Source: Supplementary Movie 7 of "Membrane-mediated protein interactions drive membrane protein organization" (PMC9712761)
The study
The authors use high-speed atomic force microscopy (HS-AFM) to watch unlabelled membrane proteins in lipid bilayers of chosen thickness. The protein is the E. coli water channel Aquaporin-Z (AqpZ), a tetramer, carrying the W14A mutation. Small two-dimensional AqpZ arrays are placed on mica, then lipid vesicles are added, which spread into a continuous bilayer around the arrays.

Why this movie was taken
Most of the paper's movies were recorded at 1 frame/s; this one was recorded at 4 frames/s, over a smaller scan area, to check measurements of short events at array edges. The bilayer is DOPC (C18 lipid). There is no fluorescence: colour shows height, with brighter meaning taller. AqpZ can show its extracellular or its cytoplasmic face, and the extracellular face protrudes further. Single panel, 0.5 nm/pixel, scale bar 25 nm; the printed clock is in seconds, 0 to 196. The black area around the image is outside the scan. About half of the file's frames appear to be duplicates.

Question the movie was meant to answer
How do AqpZ arrays and the molecules at their edges behave over time at this faster imaging rate?

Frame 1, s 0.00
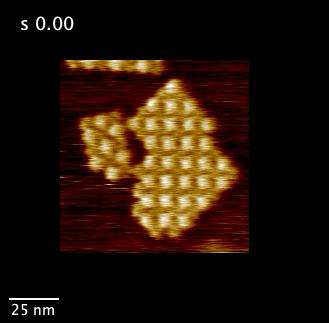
Each AqpZ tetramer is four water channels side by side, normally passing water across the *E. coli* inner membrane. Here transport is not being measured; the question is what holds tetramers together within a bilayer. Tetramers at an array edge have fewer neighbours than those inside, so they should be first to leave and the sites where new ones bind. How long they stay reflects direct protein contacts plus any cost of fitting DOPC lipids around the protein. In other work Trp14 lines a lipid-filled opening between subunits of one tetramer (PMC10867769), so W14A may loosen the tetramer or its lipid binding; whether it also weakens contacts between tetramers cannot be told here. Faster scanning tests whether brief visits were missed.

At the start, one large array is well ordered, with about 30 tall extracellular faces repeating every 9 nm or so. Lower tetramers, probably showing cytoplasmic faces, sit half a repeat between them, as the two low bumps along the bottom edge show, so neighbours alternate in orientation, matching the up-and-down insertion reported for reconstituted AqpZ (PMC12412613). A smaller array with about seven tall faces lies alongside, its lattice rotated, so the two are touching rather than merged, with a pocket of membrane between them. Another array enters at the top. The stepped edges and protruding corners expose weakly bonded tetramers. Surrounding lipid looks mostly flat, apart from a hazy patch beyond the bottom corner; any freely diffusing tetramers would move too fast to resolve, though the streaks below the small array could be such molecules or scan noise.

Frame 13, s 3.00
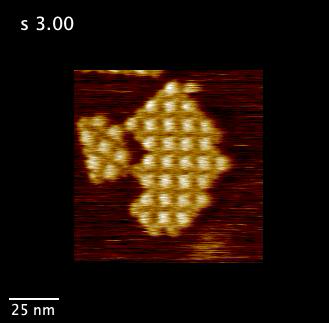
Tetramers are exchanging between the array edges and the surrounding bilayer within a second or so, while the interior lattice keeps every molecule. The large array's apex tetramer is gone by 0.5 s, exposing the two lower, oppositely oriented neighbours that held it, and the site is filled again by 1.5 s, whether by the same molecule or another. This supports the alternating packing and suggests that a corner with only two contacts is easily broken and re-formed. At 3 s a second, streaky tetramer shows one repeat from the apex, probably weakly held or caught partway through a scan.

Losses are not all refilled. The far corner sheds its low tip by 1.0 s and one tall tetramer by 1.5 s, and a low molecule leaves the notched side by 0.5 s. The small array loses a low tetramer from its top edge by 0.5 s and gains one at its bottom corner by 3 s. The two arrays stay unmerged, their lattices still rotated.

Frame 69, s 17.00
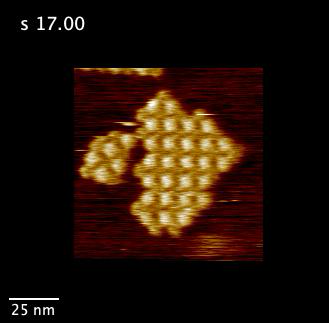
The small array behaves as a mobile raft. Between 15.5 and 16 s it sheds a tall face at the end away from its bridge. Between 16.5 and 17 s, while still small, its lattice turns by tens of degrees and its old lower contact with the large array is replaced by one near its upper corner. Its core rows stay in register, so it probably pivoted as a unit after the bridge gave way, though tall faces fell from about seven to five and some rebuilding is possible. The first bridge tetramer, at the large array's corner, had already left by 12 s. The lattices remain misaligned, so the arrays still cannot merge.

The large array reshapes by edge exchange while its interior stays intact. A tall tetramer joins on the side away from the small array by 5 s, and a low one caps the point there by 12 s. A tall one below it, present at 5 s, is gone by 8 s. By 14 s the apex and a tall neighbour are lost, leaving a low tip. Losses modestly exceed gains, with tall faces going from about 29 to 27, a difference that exchange near equilibrium with tetramers in the lipid could produce by chance.

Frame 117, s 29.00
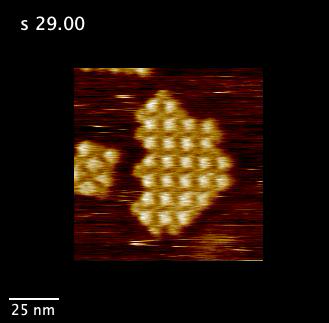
The small array is now drifting free of the large one while keeping its lattice, which strengthens the case that it moves as a raft. By 19 s it has turned again, lost its upper-corner bridge and regained a sixth tall face. It then holds nearly still until 27 s, with one corner only a few nanometres from a protruding low tetramer. By 29 s it has turned back somewhat and moved away, partly out of the scan. Perhaps a weak contact or drag on the mica held it; no stable bond formed.

The large array redistributes tetramers around its edge. On the side away from the small array, a tall face and the low tip beside it are gone by 19 s, and a tall one joins a row lower by 23 s and stays. About 27 tall faces remain, consistent with balanced exchange. The pocket between the two bottom low tetramers is visited at 21 s, apparently mid-scan, empty at 23, filled at 25 and empty by 27: two neighbours probably give only a brief hold.

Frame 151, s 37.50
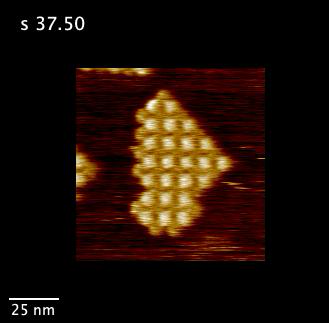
The large array is shedding its most weakly held tetramers and becoming more faceted. By 29.5 s the overhanging tall tetramer on the side away from the small array is gone, leaving a straight diagonal edge of alternating tall and low molecules. Along such an edge each tetramer touches three neighbours rather than two, which probably explains why it persists to 37.5 s. A tall tetramer also appears on the opposite side by 30.5 s, apparently held by two low ones; it is still there at 32 s but gone by 33 s.

Below the far point, a second tall tetramer is lost by 33 s while the one beneath it shows only as a streak, probably caught detaching; it is gone by 33.5 s, exposing a low neighbour. Tall faces fall from about 27 to 24, so exchange balances less well here than earlier notes suggested, although a few molecules could be chance fluctuation. The interior keeps every tetramer.

The small array turns by 30 s to point a corner across a lipid gap of about 10 nm and holds that distance until 37 s, then draws back within half a second. It makes no contact.

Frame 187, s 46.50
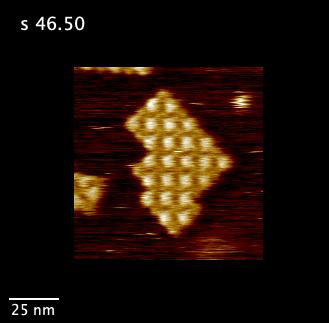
The large array is unravelling at one corner and rebuilding elsewhere, and its interior lattice stays complete. At the bottom corner nearest the small array, an outer low tetramer leaves first, by 38.5 s; the tall one it touched and the low one on that molecule's other side are both gone by 39 s, leaving a straight diagonal edge. This order fits a cascade: the first departure cuts the tall tetramer to two contacts, although the last two could have left together. A low tetramer on the notched side goes by 38 s too, opening a notch.

Near the apex a tall tetramer visits the site between two low ones at 41 s, leaves, and then docks from 43.5 s; the site is still filled at 46.5 s. Two contacts can therefore hold longer than earlier visits suggested, unless molecules are swapping there unseen. A low molecule at the bottom corner at 43.5 s, with only one apparent neighbour, is gone by 45 s. Tall faces dip to 23 at 39 s and return to 24, so the net loss has paused.

The small array wanders, turns and never docks. A compact feature in the lipid at 46.5 s may be a briefly trapped tetramer, but one streaky frame cannot identify it.

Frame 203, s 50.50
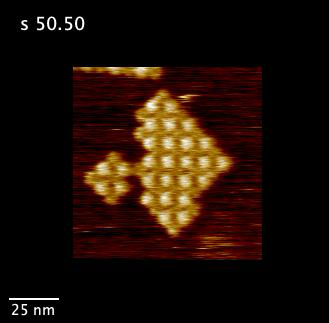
The small array has drifted back through the lipid and now touches the large one through a single low tetramer on its notched edge. Turning and advancing, it brings a corner close to the large array by 50 s and makes contact by 50.5 s. Its rows are nearly parallel to the large lattice but apparently offset, so this looks like a point contact, probably fragile. The low tetramer at its facing corner is no longer visible, perhaps shed as the arrays met. Fully in view, the raft has four tall faces rather than six, so it has shrunk.

Near the apex, the tall tetramer docked between two low ones leaves between 48 and 48.5 s, and both partners stay. Two contacts held that site for about five seconds, unless molecules swapped unseen. The large array now has 23 tall faces and an intact interior.

The compact lipid feature moved roughly 10 nm by 47 s and was gone by 48 s, which strengthens the case for a diffusing tetramer.

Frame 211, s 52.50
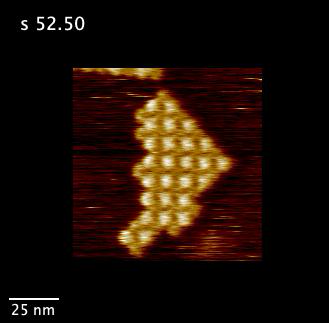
The small raft has broken its point contact, drifted around the large array and apparently merged with it at the bottom corner, the first in-register docking seen. By 51 s it is back in the lipid, while the bridging low tetramer stays on the large array, so that contact was as fragile as suspected. The raft smears as it moves at 51.5 s, then drops nearly 30 nm to the lower scan limit within about half a second.

By 52.5 s, three more tall tetramers extend the large array's rows, with low ones between them. They sit close to its lattice positions, suggesting that the raft rotated until its edge could form several alternating contacts at once. The fourth tall face is missing, so the raft probably lost or rearranged tetramers on docking; part of it was out of view at 52 s.

Below the far point, a tetramer visits at 51 s and is gone by 51.5 s. The large array's interior stays intact.

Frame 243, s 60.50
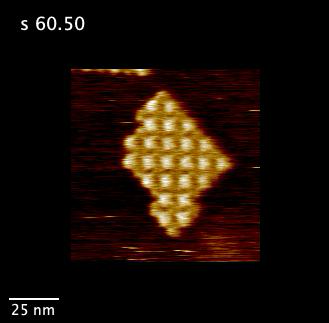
The raft's merger was real but short-lived: the added material is lost within about four seconds, then the large array rebuilds elsewhere. The outermost tall tetramer goes by 53.5 s and the low tip by 54 s. By 54.5 s a low one within the arm follows, leaving one tall face hanging. By 55.5 s the arm's root gives way: a tall tetramer that had belonged to the large array since the start leaves. The hanging face, the tall one above it and the low one between them stay through 56 s, then all go within the next half second, leaving a straight diagonal edge. Loss was therefore stepwise at first, with the last part either unzipping rapidly or detaching as a piece. In-register docking does not secure a thin arm, probably because most of its members sit at edges with few contacts.

Meanwhile, a low tetramer fills the gap in the notched edge by 55.5 s, and by 60.5 s two tall ones flank it. The low molecule probably created both sites, a cooperative step in growth. Tall faces fall from 26 to 22, then recover to 24. A streaky visitor at the opposite edge at 58 s is gone by 59 s. The interior stays intact.

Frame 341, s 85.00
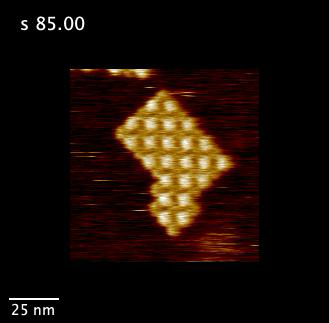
The large array is still moving tetramers between edge sites while its interior lattice stays complete. It fills in near the apex and erodes on the side that the raft once faced. By 68 s a tall tetramer joins the row below the apex and a low one caps that corner, making a straight edge. The cap, with two contacts, is missing at 69.5 to 70 s and again at 71.5 s before staying from 72 s. The tall tetramer stays throughout, dropping from three contacts to two each time, so a brief loss of one neighbour need not release it.

Below them, a tall tetramer leaves by 76 s, its low partner by 76.5 s, and the next tall tetramer, left with about two contacts, by 77.5 s, exposing a low molecule. This order, one molecule after another within about two seconds, fits stepwise unzipping, in which each departure weakens the next molecule. On the opposite edge, a tall visitor at 77 s is gone by 78 s.

Tall faces rise from 24 to 25, then fall to 23, so gains and losses roughly balance. The raft is not seen again, so this remodelling appears to use individual tetramers.

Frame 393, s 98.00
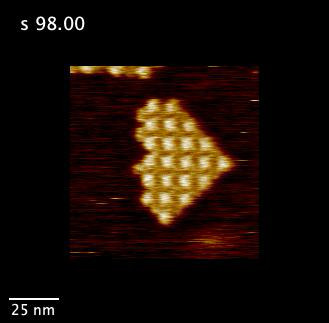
The large array is reshaping fastest at its exposed corners, and much of the order fits the contact-counting explanation. The low cap at the corner beside the apex is gone by 96 s, leaving the two tall tetramers it joined with two contacts each; both are gone by 96.5 s, and the apex's low tip by 97 s. At the bottom end a low side tetramer leaves by 91.5 s, but its tall neighbour stays until 96 s. That tall one and the bottom tip are gone by 96.5 s, leaving a straight diagonal edge below the far point. Losses at two ends more than 50 nm apart fall within the same half second, so besides chance a shared disturbance, such as the scanning tip, is possible.

Growth refills the notched side. A tall tetramer docks by 87 s, a low one caps it by 91.5 s, and both are present at 98 s; a second tall one has joined below by 97 s. Tall faces rise from 23 to 24, then fall to 22, while the interior stays intact.

The hazy patch that has lain in the lipid beyond the bottom corner since the start persists, perhaps protein moving too fast to resolve. It predates the raft's breakup, so it need not be raft material.

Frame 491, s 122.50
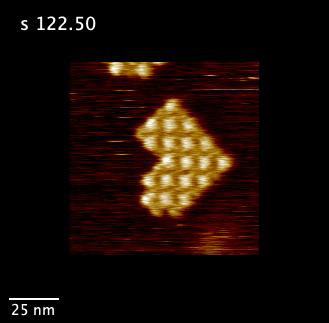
The large array is losing tetramers overall, and the notch now cuts into molecules present since the start. The low cap added at about 91 s is gone by 99 s, leaving an original tall tetramer above it with two contacts; that tall one is gone by 100 s. The tall tetramer that docked at about 87 s, just below, also has only two contacts by then, yet stays to 122.5 s, so contact number does not fix a lifetime.

Near the apex, a low molecule bridges the two top tall tetramers from 100 s to 116 s. It is gone by 116.5 s, as a streaky mobile body passes beside the apex; by 117 s the tall tetramer nearer the notched side and its low flank are gone too. Losing the bridge left that tall one with two contacts, fitting another unzipping. The resulting diagonal edge holds to 122.5 s.

The bottom pocket, cradled by two persistent low tetramers, fills and empties at least four times between 100 and 117 s, each visit lasting two seconds or less, and stays empty from 117.5 s. Tall faces fall from 22 to 19, with the interior intact. The array at the top also erodes from one end, so net loss may be general. The hazy patch persists in place, perhaps mobile protein that is somehow confined.

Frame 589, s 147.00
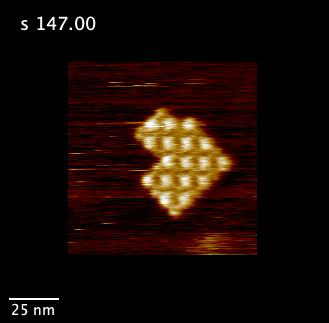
The large array is now near balance, with its smaller interior intact: tetramers come and go mainly at corner sites, and tall faces number 19, then fluctuate between 16 and 18, ending at 17. The apex behaves like a reversible ladder. Its tall tetramer is gone by 123 s and one supporting low one by 125 s; the low returns by 131 s, the tall for short visits at 134 to 135.5 s and 137.5 to 138 s, and that low is gone again by 140.5 s. The tall one appears only when both supports are present, which strengthens the contact-counting explanation.

The bottom corner loses a tall tetramer and its low partner by 126.5 s without lasting replacement; streaks there may be brief visitors. A tall one on the notched side is missing at 133 to 134.5 s and 138.5 to 140 s, returning each time. Two low molecules with about two contacts each are seen throughout, so contact number probably sets the odds, not a fixed lifetime.

The top array loses its last two tall faces in view one at a time, by 126 and 127.5 s, while material behind them still grazes the scan limit until about 133 s. Its front row therefore probably dissolved rather than drifted away.

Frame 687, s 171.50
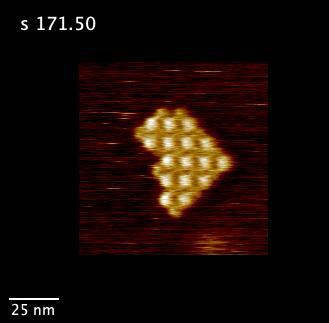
The large array stays near balance: its interior keeps every tetramer while edge sites fill and empty. Tall faces move between 16 and 18, ending at 16. At the apex, one low tetramer stays throughout, while its partner comes and goes: present from 149 to 151 s and 154 to 155 s, then from 157 s onward. The tall tetramer they hold between them is there only from 157 to 160.5 s, although both supports remain to 171.5 s. Two supports therefore appear necessary but not sufficient, and docking is probably a matter of chance arrival and escape.

On the notched side, a two-contact tall tetramer leaves and is replaced three times, with gaps of about one to three seconds, before going again by 171 s. The low one below it, which loses a contact each time, survives the first three losses but is gone by 171 s as well. Beneath the far point, a tall and low pair appears at 167.5 s and is gone by 169 s, so mutual support is not enough with two contacts each.

The hazy patch keeps its place relative to the array although the scan window shifted, so it is probably real membrane material rather than a scan-edge effect.

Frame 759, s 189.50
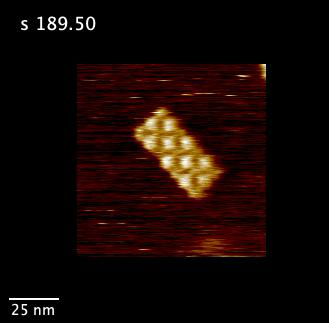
The large array has tipped from near balance into net dissolution, falling from 16 tall faces to 10, and its loss runs along its rows. The arm below the notch goes first: its last two tall tetramers and low tip are gone by 174.5 s, and the next tall one with two low neighbours by 180.5 s, leaving a straight edge.

The long diagonal edge opposite then peels from the apex toward the far point. Its end cap is gone by 180.5 s, the adjoining tall tetramer by 183.5, the next low one by 186.5, and the last three members by 189.5. This is the clearest unzipping yet: tetramers within the row have three contacts, but each departure leaves a new end with two. The apex site, briefly filled at 174.5 s, does not stop it. What remains is a compact, faceted block with no visible vacancy. The earlier "near balance" was therefore temporary; a small array with many corners may tend to shrink.

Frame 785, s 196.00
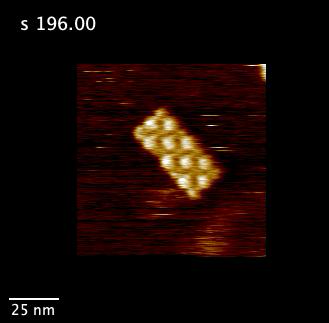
The array has stopped shrinking for now: all ten tall tetramers stay in place from 189.5 to 196 s, and so do the low ones at the four corners. Its shape may explain the pause. The survivors appear to form a complete block three tetramers wide and seven long, so only the four corner molecules have two contacts, while the rest of the edge has three and the five inside have four. Unzipping must start by losing a corner, and none is seen to go. Two contacts have held for several seconds before, so the pause may also be chance, and unseen swaps remain possible.

From 194 s a faint haze appears in the lipid beside the bottom corner, while the older patch spreads toward the array; both may be mobile protein, but neither docks.

Over 196 s the array has lost about two-thirds of its tall faces without a vacancy seen inside: interior molecules left only after neighbouring losses made them edge molecules.

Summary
AqpZ tetramers form a lattice in which each tall extracellular face is surrounded by lower, probably cytoplasmic, faces, so neighbours appear to alternate in orientation. Interior molecules have four neighbours and stay; edge molecules have fewer and exchange with the DOPC bilayer. From 0 to 3 s the apex tetramer left and its site refilled within about a second. A smaller array turned at about 17 s and then drifted as a raft, made a one-point contact at 50.5 s and apparently joined in register at 52.5 s; the added arm was lost by 56.5 s. Tall faces in the large array fell from about 30 to 24 by 37.5 s, stood at 24 again at 60.5 s after regrowth, and reached 19 by 122.5 s. They hovered at 16 to 18 until about 171.5 s. Rows then peeled from their ends, leaving ten by 189.5 s. This compact block, three tetramers by seven, held to 196 s, with no interior vacancy seen at any time.

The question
The movie answers it well for edges, less well for causes. Scored every 0.5 s, leaving out times of raft contact, molecules with one contact were almost all gone by the next view. Those with two left at about 0.12 per second (tall) and 0.045 per second (low), those with three at under 0.003, and none with four left. Peeling from 178 to 189.5 s shows departures creating new weak ends. Some two-contact molecules persist for tens of seconds, so contact number sets odds rather than a fixed lifetime; the tall and low difference is uncertain because few sites dominate. Of 77 arrivals at edge sites, 32 were seen in only one view. Thinned to one view per second, the same record catches 53 to 63 of them but gives similar two-contact rates (0.11 and 0.036), so slower imaging misses brief visits without greatly distorting loss rates. Unseen swaps, scan streaks and a single array limit precision, and one lipid thickness cannot separate protein contacts from lipid costs.

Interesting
1. The final block barely turns for the rest of the movie, whereas the raft, of broadly similar size at first, rotated and drifted. The large array may be pinned to mica. Different mobility is clear; pinning is a guess. Tracking arrays of matched size on mica and on a cushioned bilayer would test it.

2. Shrinkage comes in bursts, with a pause at a complete rectangle. At 96 to 96.5 s, opposite ends lost molecules in the same half second. Losing a corner may be the slow step, followed by rapid unzipping, but a shared disturbance is possible. I am moderately sure of the unzipping and unsure that shape causes the pause. Many arrays could be scored for corner loss and compared with a contact-counting simulation, at several tip forces to exclude tip-driven removal.

3. A hazy patch stays in the lipid near the bottom corner from the first frame to the last, keeping its place when the scan window shifts. Similar patches appear in lipid between arrays in the paper's Supplementary Movie 4. It could be mobile AqpZ confined by a substrate defect. Its persistence is clear; its identity is not. Fast line scanning there, and imaging protein-free bilayers, would help.

